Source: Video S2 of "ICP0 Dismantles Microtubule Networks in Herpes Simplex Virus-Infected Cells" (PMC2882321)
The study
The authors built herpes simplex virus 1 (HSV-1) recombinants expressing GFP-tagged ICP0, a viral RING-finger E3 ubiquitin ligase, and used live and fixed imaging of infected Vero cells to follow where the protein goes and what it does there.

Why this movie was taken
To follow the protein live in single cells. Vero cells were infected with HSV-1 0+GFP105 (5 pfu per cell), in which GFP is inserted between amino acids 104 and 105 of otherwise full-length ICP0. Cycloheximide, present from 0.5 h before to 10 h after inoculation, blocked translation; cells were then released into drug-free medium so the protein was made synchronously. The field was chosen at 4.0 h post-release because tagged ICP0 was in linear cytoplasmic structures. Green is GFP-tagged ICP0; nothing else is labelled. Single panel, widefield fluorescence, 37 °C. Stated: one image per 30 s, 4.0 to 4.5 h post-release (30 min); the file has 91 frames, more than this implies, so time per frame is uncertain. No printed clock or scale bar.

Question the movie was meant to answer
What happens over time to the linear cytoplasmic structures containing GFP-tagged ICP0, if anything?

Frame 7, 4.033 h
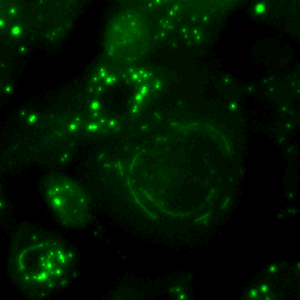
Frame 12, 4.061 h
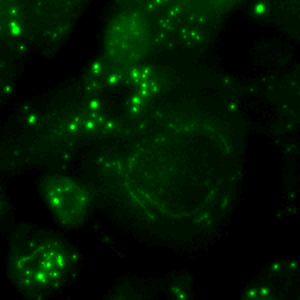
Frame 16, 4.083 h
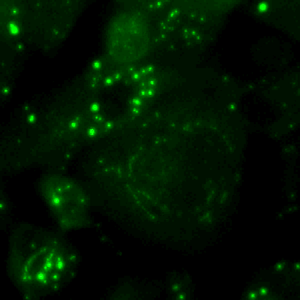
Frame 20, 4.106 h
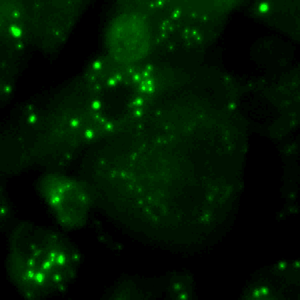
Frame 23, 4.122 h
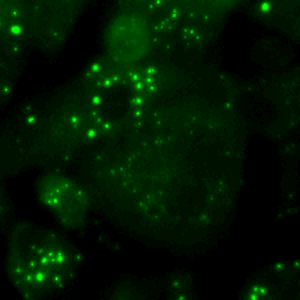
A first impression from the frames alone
Lines fail along their length by internal beading, not by shrinking from the ends. Seen: the arcs hold their course and most of their extent while gaps and beads appear at many internal points. The beads stay in a row on the old path before they vanish. Established: a microtubule losing subunits usually shortens from its ends, whereas severing, or collapse of a coat, opens internal gaps. Inference: the movie favours a process acting along the whole line, such as severing, local removal of a stabilising protein by the ligase, or a fluid ICP0 coat breaking into droplets on an intact scaffold. The last would mean that losing the ICP0 line need not mean losing the microtubule.

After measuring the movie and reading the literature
Viral protein lines bead up in place
In the one infected cell measured, three of three lines of a herpes virus protein broke into beads along their length instead of shrinking from their ends, and lines of the protein without its enzyme domain beaded in the same way when a drug that blocks microtubules was added.

ICP0 is a herpes virus ubiquitin ligase that bundles and then dismantles host microtubules. The first reader saw its lines fail by internal beading. That is correct for what could be measured: 3 of 3 long arcs, all in one cell of one movie. They become uneven between frames 5 and 20. At frame 18 they still span 84-95% of their length while 39-52% of positions survive, with three or four gaps each. Synthetic end-shrinking lines built from the same pixels were plainly detected. One arc has a weak end-first trend, and one was uneven from early on. Focus, bleaching and compression do not explain the result.

What is not tested comes first for the mechanism. Tubulin was not imaged live, so no movie here shows whether microtubule or coat fails first, and fluidity was not measured.

The control movies still narrow the choice. With the RING domain deleted and no drug, 2 of 2 measured lines stay whole. With nocodazole, 5 of 5 usable lines in 3 cells develop internal gaps while their ends persist (pictures). Internal beading therefore does not require the ligase domain when nocodazole is present, and gaps are not evidence for severing or for local removal of a stabilising protein. Nor do they rule out shortening from ends, because a bundle may hold many short filaments (inference). A coat breaking on an intact bundle is disfavoured by fixed cells, where tubulin lies in the ICP0 globules and the network is gone, but a short intermediate stage remains possible.

Several measurements go against a tidy liquid picture. Spacing in the target movie is no more regular than smoothed noise. Beads drift off the old path after about frame 24. Three of five nocodazole lines have a weak end-first trend, and thickness orders failure only roughly. Beads outshine the parent line clearly in 2 of 5 nocodazole lines and in 0 of 3 target arcs.

Signal falls 31-68% in the target arcs between frames 5 and 20. A thin nocodazole line kept its signal to a similar stage of breakup, but it and a thick line lost signal later; only 1 of 3 kept it throughout. Release of ICP0 by the intact protein is therefore a lead only.

The source already reports dispersal, its fluid look, the nocodazole match and thickness dependence, and raises katanin; its Fig 7B shows bead rows. Beading of a coat on microtubules is known for TPX2. This is a real but mostly anticipated case of a known kind.

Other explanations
(1) Severing at many sites by a cell enzyme such as katanin, raised by the authors: about 15%. For: internal gaps. Against: the same pattern arises with nocodazole and no RING domain, so gaps are not diagnostic. Untested, not excluded. (2) Bundle of short overlapping microtubules, each shortening from its own ends, seen as internal gaps in widefield: about 12% as the full account, and compatible with the best explanation. It undercuts the step from 'internal gaps' to 'not end-shortening'. Untested. (3) Coat breaks into droplets on an intact microtubule bundle: about 10%. For: beads first keep to the old path; TPX2 does this on microtubules. Against: tubulin in the globules and lost networks in fixed cells; 2 of 2 RING-deleted lines stay whole without drug; beads later leave the path. A short intermediate stage is not excluded. (4) Focus, bleaching or compression artefact: about 3%. Against: stable blob sharpness, brightening nucleus, continuity across frames.

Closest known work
Nearest: PMC2882321 (source, opened): same dispersal, nocodazole match and thickness dependence; Fig 7B already shows bead rows. Nearest outside it: PMC10284871 (opened at passages): says, citing Setru et al. 2021, that TPX2 coats a microtubule uniformly and then beads into regularly spaced droplets; a cell protein, regular spacing, scaffold kept, whereas here spacing is irregular and the scaffold is probably lost. The Setru paper was not found or opened. PMC9106579 (opened at passages): tubulin localises near stress-granule surfaces after nocodazole; a different structure. Abstract only: PMC6959270 (TPX2-tubulin co-condensates), PMC13308056 (condensates bundle microtubules by capillary force), PMC8123221 (liquid-like ICP4 in the nucleus). LEFT AS NEW: the measurement that the lines fail internally in one S2 cell, and the lead that signal is lost there earlier than in nocodazole. No later live study of ICP0 line breakup turned up in 10 searches.

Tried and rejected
Fixed-path kymographs lost the lines as the cell shifted; replaced by path tracking. Regular spacing as a sign of a liquid instability: not shown in S2; more even in S4 thick lines (CV 0.08-0.20), but with only 3-5 intervals per line. Lasting confinement of beads to the old path: decays after about frame 24. Signal conserved under nocodazole in general: rejected, since it held to the end in only 1 of 3 lines; my first draft cited only that line. Bleaching, focus and compression as causes: rejected. S4 tracks topthin, nucthin and late outerR were contaminated by neighbouring lines; the first two are excluded from the 5 usable lines, and outerR is used to about frame 32.

